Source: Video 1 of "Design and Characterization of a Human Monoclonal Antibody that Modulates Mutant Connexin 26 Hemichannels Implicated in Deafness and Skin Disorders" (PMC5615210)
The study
The authors selected a human antibody, abEC1.1, from a phage library using a peptide from an extracellular loop of connexin 26. Connexin 26 forms hemichannels (open to the outside of the cell) and gap junction channels (between cells). They test what the antibody does in cell lines and in cultured mouse cochlea.

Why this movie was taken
To compare calcium activity in the same cochlear culture with the antibody and after its removal. The tissue is the greater epithelial ridge, apical turn, from a postnatal day 5 C57BL6/N mouse. Left panel: with abEC1.1 (952 nM, applied for 20 min before recording). Right panel: after washout with normal extracellular solution. Pseudo-colour shows change in fluo-4 fluorescence (ΔF/F0), a calcium indicator; no colour scale is visible in the frames checked, but warmer colours presumably mean larger increases. Spinning disk confocal, 1 frame per second, 34–36 °C. The printed clock runs from about 47 to 273 s. Scale bar 20 µm.

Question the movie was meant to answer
How does calcium activity in this tissue compare, in timing, place and extent, between the antibody and washout conditions?

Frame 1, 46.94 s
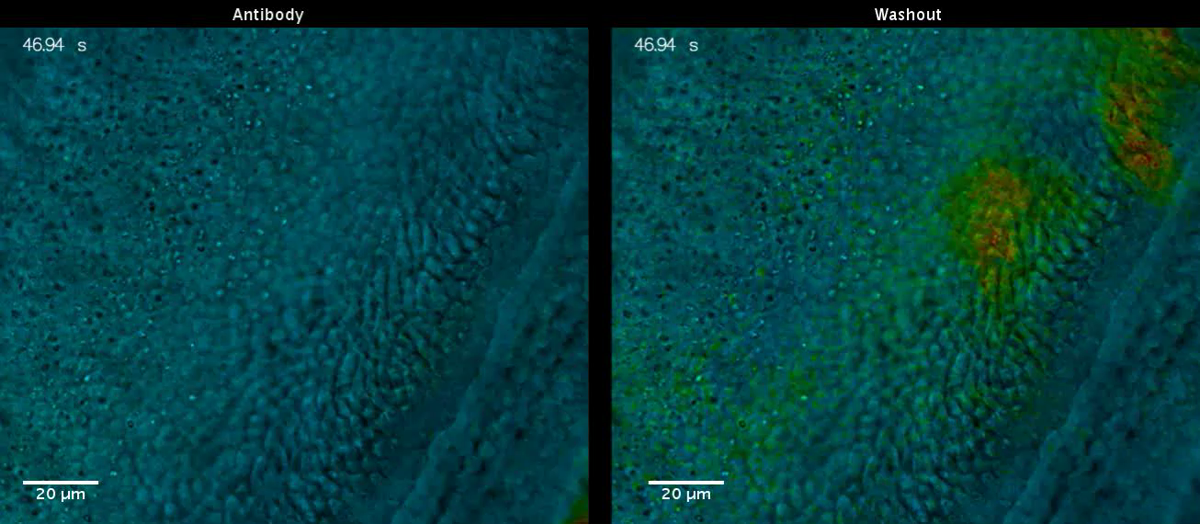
This is the greater epithelial ridge of a cochlea about a week before hearing begins, a sheet of tall supporting cells coupled by connexin 26 and connexin 30 gap junctions. In other work, these cells spontaneously release ATP through connexin hemichannels; ATP acts on receptors of neighbours, and IP3 then frees calcium from the endoplasmic reticulum. Calcium in turn favours hemichannel opening, so further ATP release, with IP3 passing through gap junctions, spreads the rise as a wave (PMC3408374). These waves raise the firing rate of inner hair cells before hearing, although those cells can also fire without them (PMC5242392). An antibody against a connexin 26 extracellular loop could reach hemichannels from outside, and this one also blocks human connexin 30 hemichannels in cell lines (PMC6584803), so the comparison asks how much this activity depends on connexin hemichannels generally.

After washout, the ridge is already active: fluo-4 reports raised calcium in two separate multicellular domains. The one inside the field spans roughly 30–40 µm and falls off from a strong core to weaker flanks, as expected if a messenger spreads from a source, though one frame cannot show its direction. Weaker rises are scattered elsewhere. With antibody, nearly all of the same ridge sits near baseline; the only clear rise is a small patch at the field's edge, across the furrow bordering the ridge. These are separate recordings, so a single matched clock time could simply catch a quiet interval.

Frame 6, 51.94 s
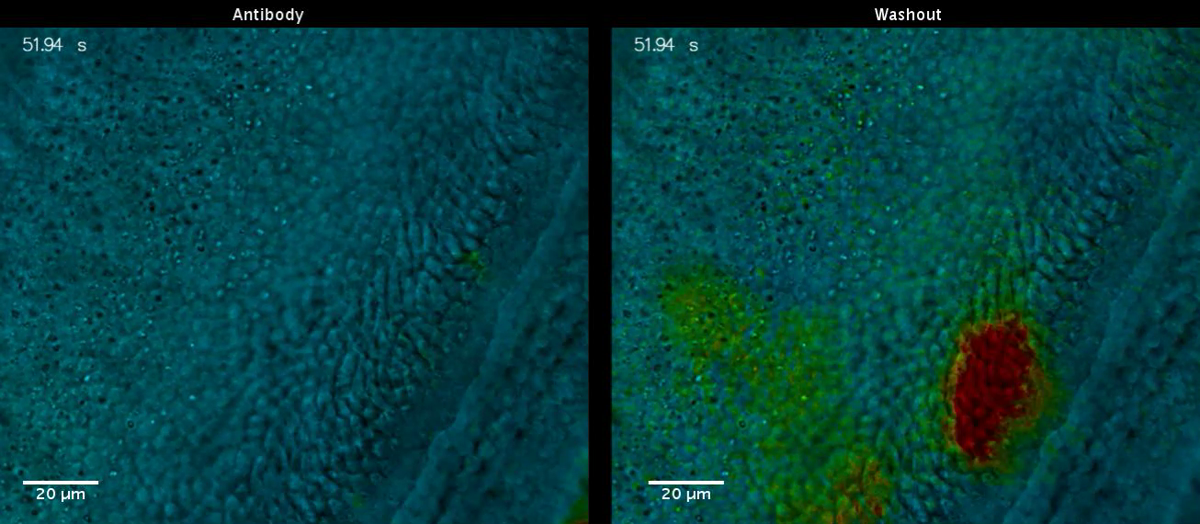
After washout, the ridge ends one round of calcium signalling and starts another elsewhere. The two earlier domains fade over about 3–4 s, presumably as pumps return calcium to the ER and out of the cells. Weaker rises then begin farther from the furrow at about 49 s, and one broadens through many cells, mostly away from the furrow. The strongest event ignites at about 51 s beside the furrow: within 1 s its core grows from roughly 14 µm to 25 by 40 µm, so its front covers about 10 µm in that second. Such speed and spread fit ATP diffusing outside the cells and triggering IP3-driven release, perhaps with further ATP release; IP3 passing through gap junctions could contribute.

With antibody, a tiny rise appears at the furrow edge of the ridge at about 51 s but stays local. These cells can therefore still raise calcium; what may be missing is recruitment of neighbours, although one small event cannot establish that.

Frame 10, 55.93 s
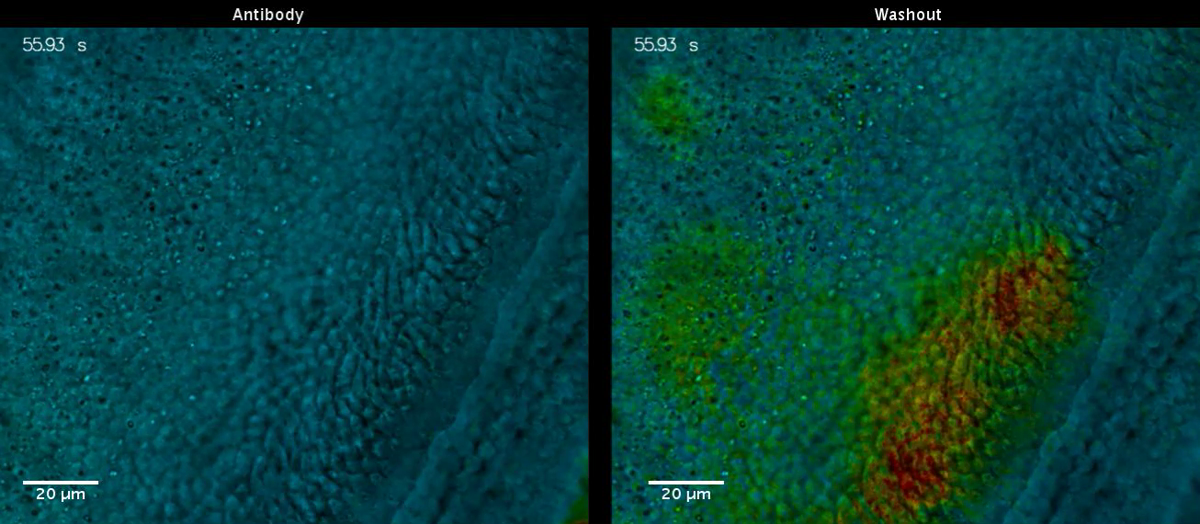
After washout, the furrow-side event becomes a travelling calcium wave along the ridge. For about 2 s it lengthens both ways parallel to the furrow and merges with a weaker, already active domain, so growth at that end mixes two events. From about 54 s, cells near its origin, especially those facing the furrow, fall first while both ends stay high, leaving two strong zones in a response about 85 µm long. Recovery behind the front suggests each cell gives a transient of a few seconds, probably as IP3-driven release ends and pumps remove calcium. The free end advances about 9 µm in the first second, then slows, as a diluting messenger would.

Farther from the furrow, the weaker domain shifts outward and dims, and a separate patch starts at about 55 s, pointing to another initiation site. With antibody, the tiny rise vanishes within 1 s and recruits no neighbours; the ridge then stays at baseline.

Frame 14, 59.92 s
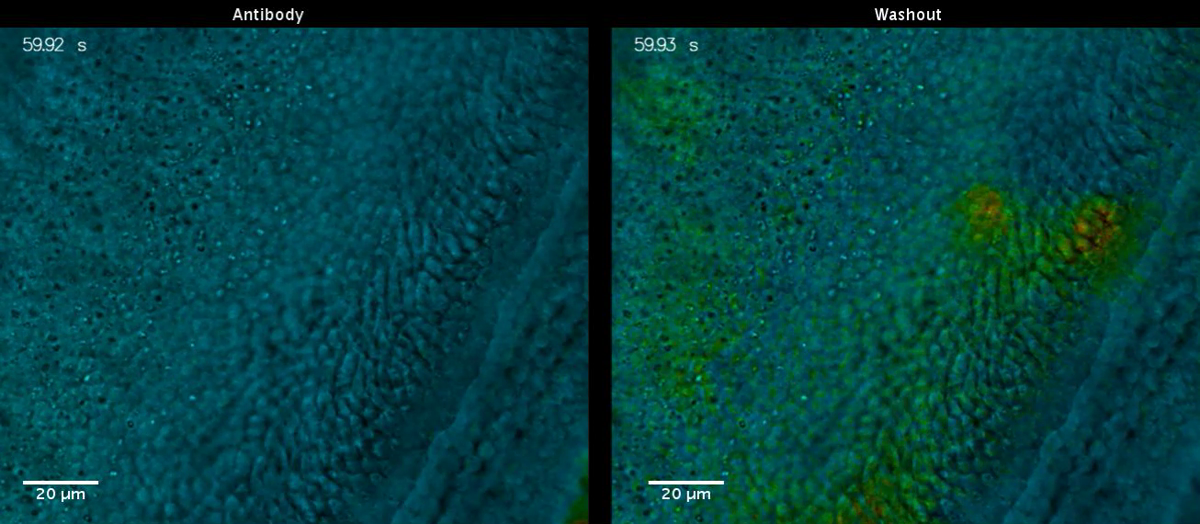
After washout, the travelling wave dies away while the ridge starts two new calcium rises at its margin. Both strong zones drop sharply by about 57 s. Cells facing the furrow recover first, as they did behind the front, while the end leaving the field stays raised longest.

At about 58 s a compact rise appears beside the furrow, just beyond the spent free end, and strengthens within 1 s. A second starts at about 59 s, some 30 µm away and farther from the furrow, widening from roughly 10 to 17 µm in the next second. Both are stronger than the fading tissue beside them and begin as separate foci, so fresh ATP release is likelier than passive spread. Residual ATP or IP3 from the old wave may have primed these cells, but coincidence is possible. The weaker distant domains decay slowly.

With antibody, a rise a few cells wide near the furrow-side ridge appears at about 57 s and has nearly gone a second later: a second failed recruitment, strengthening the case that spread, rather than calcium release itself, is lacking.

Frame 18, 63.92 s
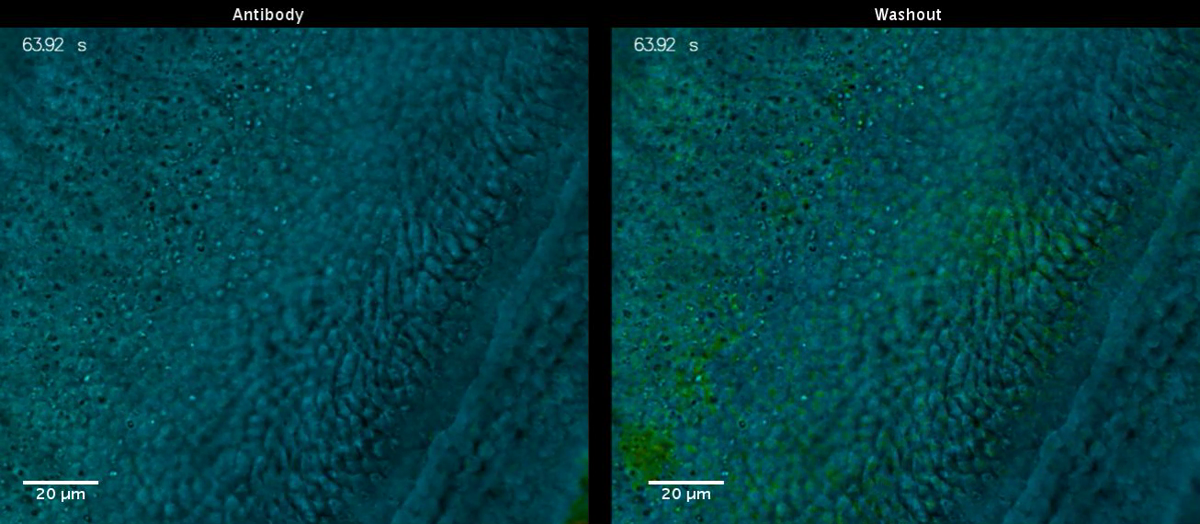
After washout, the two new foci fuse into one local calcium response, then die out without becoming a travelling wave. At about 61 s the furrow-side focus is already falling, while the other spreads toward it and cells between them peak, giving a domain about 45 µm across. Overlapping ATP or IP3 from both sources could have pushed these middle cells over threshold. The domain then weakens, its furrow-side cells first, and is nearly gone by 64 s. The ridge ahead also stays quiet. The wave of 52–57 s did not visibly reach it, but the margin there had been raised at 47–49 s, so a smaller ATP release and some remaining refractoriness could both explain the stop. The old wave's last raised cells recover too, and at 64 s a separate rise about 14 µm wide starts far from the furrow.

With antibody, the ridge stays at baseline. The patch across the furrow persists, dimming only slightly, unlike the seconds-long transients. It may be a cell that clears calcium very slowly, or slow drift in resting fluorescence, rather than signalling.

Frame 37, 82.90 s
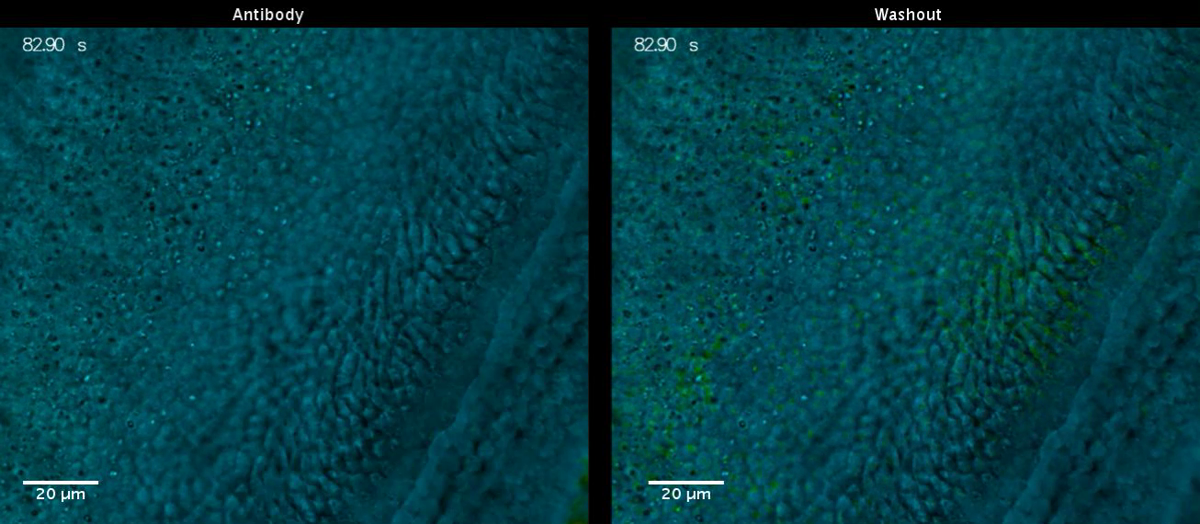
With antibody, the ridge now produces a calcium response shared by many cells, so the earlier idea that recruitment is missing was too strong. By 73 s a rise at least 30–40 µm across occupies the ridge far from the furrow and runs out of the field. It is faint by 77 s and gone by 80 s. Some messenger still spreads: incomplete hemichannel block, another ATP route, or IP3 through gap junctions could explain this.

After washout, activity remains stronger and more frequent. A furrow-side focus about 20 µm wide at 67 s reaches roughly 45 µm by 70 s, advancing away from the furrow and along the ridge while cells at its origin already fall. As it fades, a second strong domain appears by 77 s about 40 µm away. Its core was near baseline at 73 s and outshines the fading wave, favouring fresh ATP release over passive spread. It partly overlaps recently active cells, suggesting brief refractoriness, and nearly vanishes by 83 s. Weaker distant rises also come and go.

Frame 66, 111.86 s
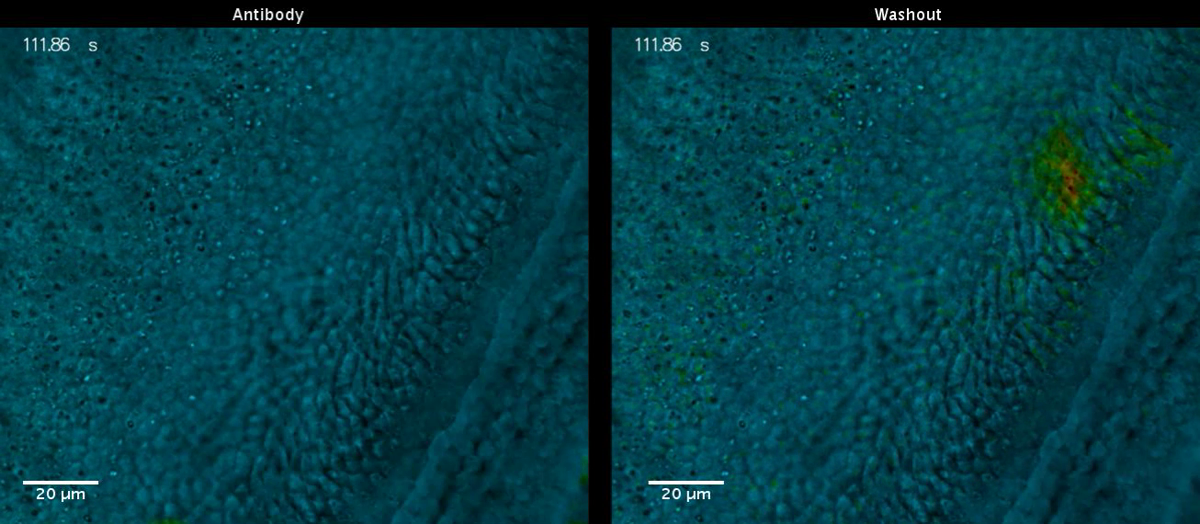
After washout, the ridge fires its strongest response since the wave of 52–57 s, and part of it travels. At 84 s a focus about 30 µm wide ignites beside the furrow, in cells near baseline a second earlier; within 2 s high calcium spans about 65 by 57 µm. Cells at the origin recover first. The response then splits: one zone lingers on one side of them, while cells about 30 µm along the furrow on the other side peak only at 90 s, about 5 s after the origin. That late peak exceeds the one in the cells between, so renewed ATP release is likelier than dilution alone. This ground had responded at 67–72 s, so recovery takes at most about 15 s. From 98 s a second large response grows from 18 to about 65 µm in 2 s, divides into two strong zones as it moves out of the field, and is almost gone by 107 s. Far from the furrow, a 20 µm focus broadens to about 35 µm and weakens, consistent with a diluting messenger.

By 111 s a new focus about 30 µm across lies at the origin of the 84 s response, and at 112 s it is already weaker.

With antibody, only faint rises appear at the field's edges, so sources outside cannot be excluded. The patch across the furrow has dwindled, which argues against a permanently calcium-loaded cell. The repeated contrast supports hemichannel block, though separate recordings could still differ.

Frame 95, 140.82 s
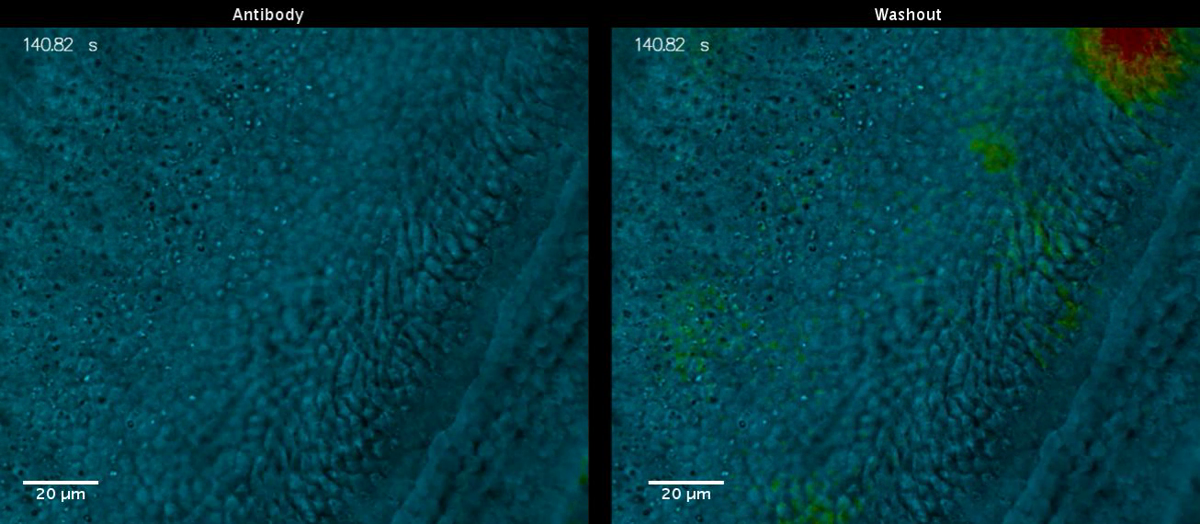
After washout, the ridge joins two calcium sources and then fires the same ground again, more strongly. At 116–117 s two foci start about 60 µm apart beside the furrow; by 119 s they have met, and raised calcium spans nearly 100 µm. Overlapping ATP could recruit the cells between them. The joined response is already weakening when, at about 121–122 s, cells between the original sources rise again. High calcium then spreads back toward the first source at roughly 15 µm/s, and by 124 s the strongest zone is about 70 by 30 µm, larger than in the first pulse. A diluting messenger cannot strengthen in this way, so fresh ATP release is likely, and cells that had fallen only partly were not fully refractory. The ridge is near baseline again by 131 s.

At the far margin, a rise enters from the field's edge at 126–128 s and moves about 20 µm inward by 135 s while weakening. A much stronger rise appears at the edge by 140 s and by 141 s overlaps part of that path, favouring renewed release.

With antibody, a weak rise well inside the field grows from about 9 to 14 µm within a second at 116–117 s and is gone by 119 s. A source within this ridge can therefore still fire and recruit a few neighbours, but the response stops there, consistent with hemichannels amplifying ATP signals.

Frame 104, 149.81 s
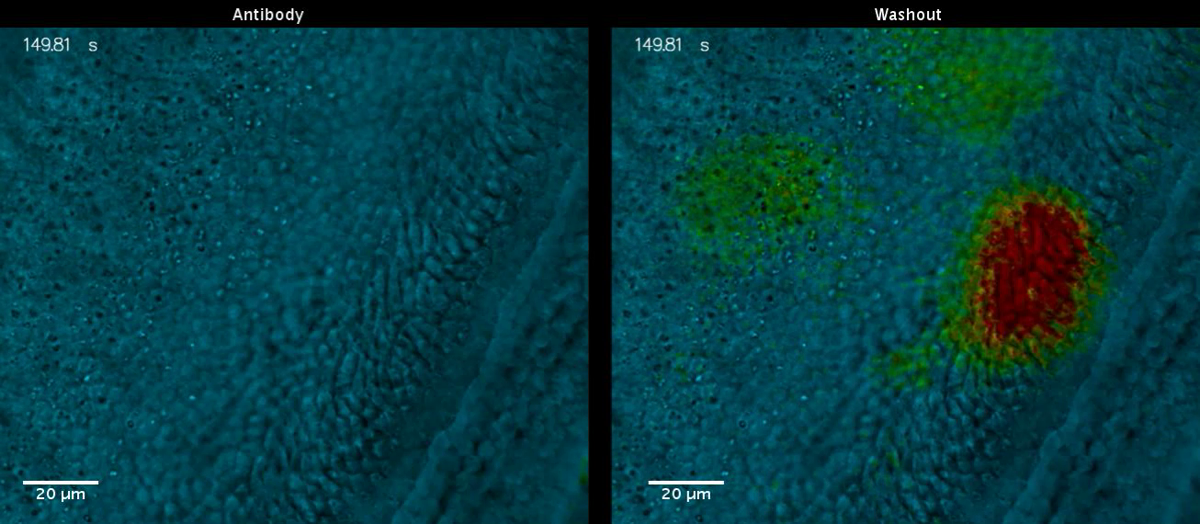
After washout, the ridge first recruits a weak band of cells, then fires a much stronger calcium response from the same ground. By 143 s the small foci ahead of the far-margin response join into a curved band about 65 µm long. By 144 s it meets that response, while the cells it encloses beside the furrow stay quiet, perhaps refractory. By 147 s most of these cells have recovered. Within the band's fading territory, a strong rise about 30 by 36 µm appears by 149 s and reaches 43 by 50 µm a second later, its front advancing about 7 µm. The weak response evidently left ER stores well filled, and so sudden and strong a rise favours fresh ATP release.

Two broader, weaker rises start 50–80 µm away, each reaching about 45 µm, so several sources fire within about 3 s.

With antibody, the ridge stays at baseline throughout, widening the contrast in frequency and extent expected from hemichannel block.

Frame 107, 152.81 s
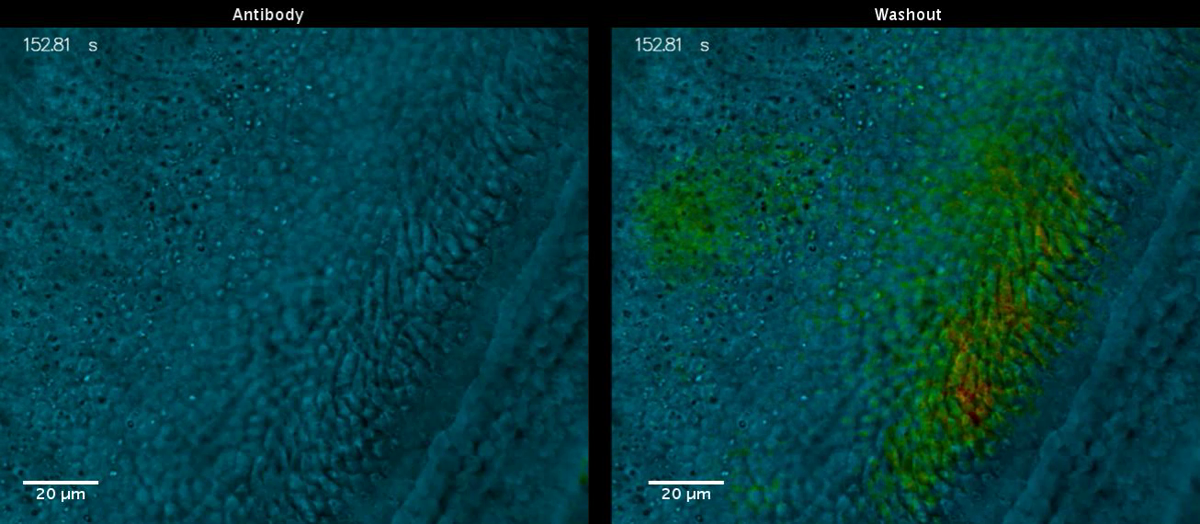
After washout, the strong focus becomes a calcium wave travelling along the furrow side of the ridge. Its core is still high at 151 s, then collapses within about a second, while cells ahead, at baseline at 150 s, rise in turn. The front advances roughly 10–20 µm each second, and by 153 s a response about 115 µm long has its highest calcium near the leading end. A moving peak over recovering cells implies renewed IP3-driven release as the front passes, perhaps sustained by further hemichannel ATP release. Its falling strength suggests that this relay is losing ground to dilution. A small patch ahead was already active, so part of the extension is merging; the other end also joins a fading neighbouring rise. Tissue across the furrow stays quiet.

Far from the furrow, the weak domain shifts about 20 µm outward as its trailing cells recover, so it too travels, at low amplitude.

With antibody, the ridge remains at baseline.

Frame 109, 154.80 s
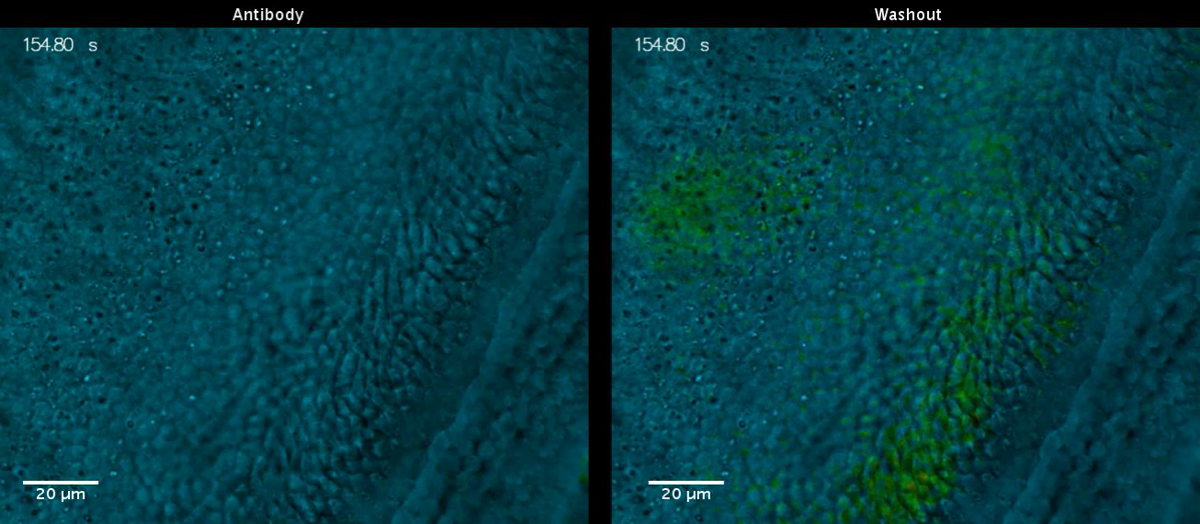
After washout, the furrow-side wave loses strength as it runs along the ridge toward the field's edge. Most cells along its length recover together, with the steepest fall between 152.8 and 153.8 s, as expected if IP3-driven release ends and pumps quickly lower calcium. Cells at the leading end do the opposite: their calcium still rises slightly, so the peak moves about 30 µm in 2 s (roughly 15 µm/s). This new peak is well below the earlier one, supporting a relay fed by less ATP or IP3 with distance. The wave may continue beyond the field. Behind it, cells nearest the furrow again recover first, and a weak patch lingers near the old origin, perhaps from residual messenger.

Far from the furrow, the weak domain now stays in place at similar strength, so its outward travel has stalled. Low, lasting calcium there suggests weak, continuing stimulation.

With antibody, the ridge stays at baseline.

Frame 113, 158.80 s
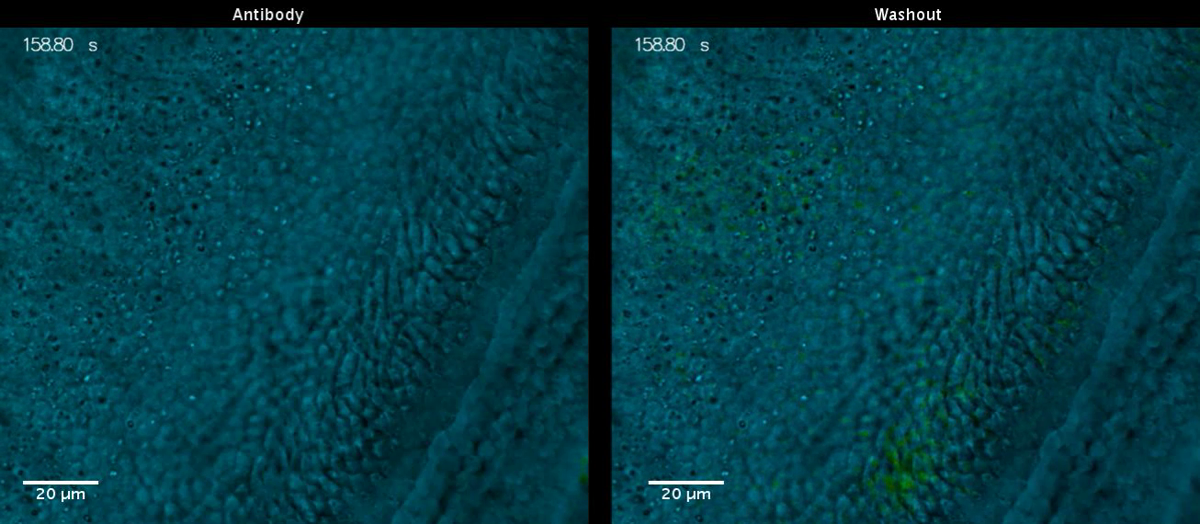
After washout, the furrow-side wave stalls near the field's edge, and cells just behind its leading end raise their calcium again. By 155.8 s the peak lies about 15–20 µm back toward the origin, within a domain roughly 40 µm long, while the rest of the wave's path falls to near baseline. Forward spread of a thinning messenger would not move the peak backward, so a local second pulse of ATP or IP3-driven release is likelier, although uneven recovery between cells could contribute. These cells were already raised, so they were not fully refractory.

The domain holds for about a second, weakens by 157.8 s, and a second later leaves mainly a patch about 15–18 µm across near the leading end; cells nearer the origin again recover first. Far from the furrow, the weak domain fades gradually to scattered traces, so the continuing stimulation I suggested there was brief at most.

With antibody, the ridge stays at baseline.

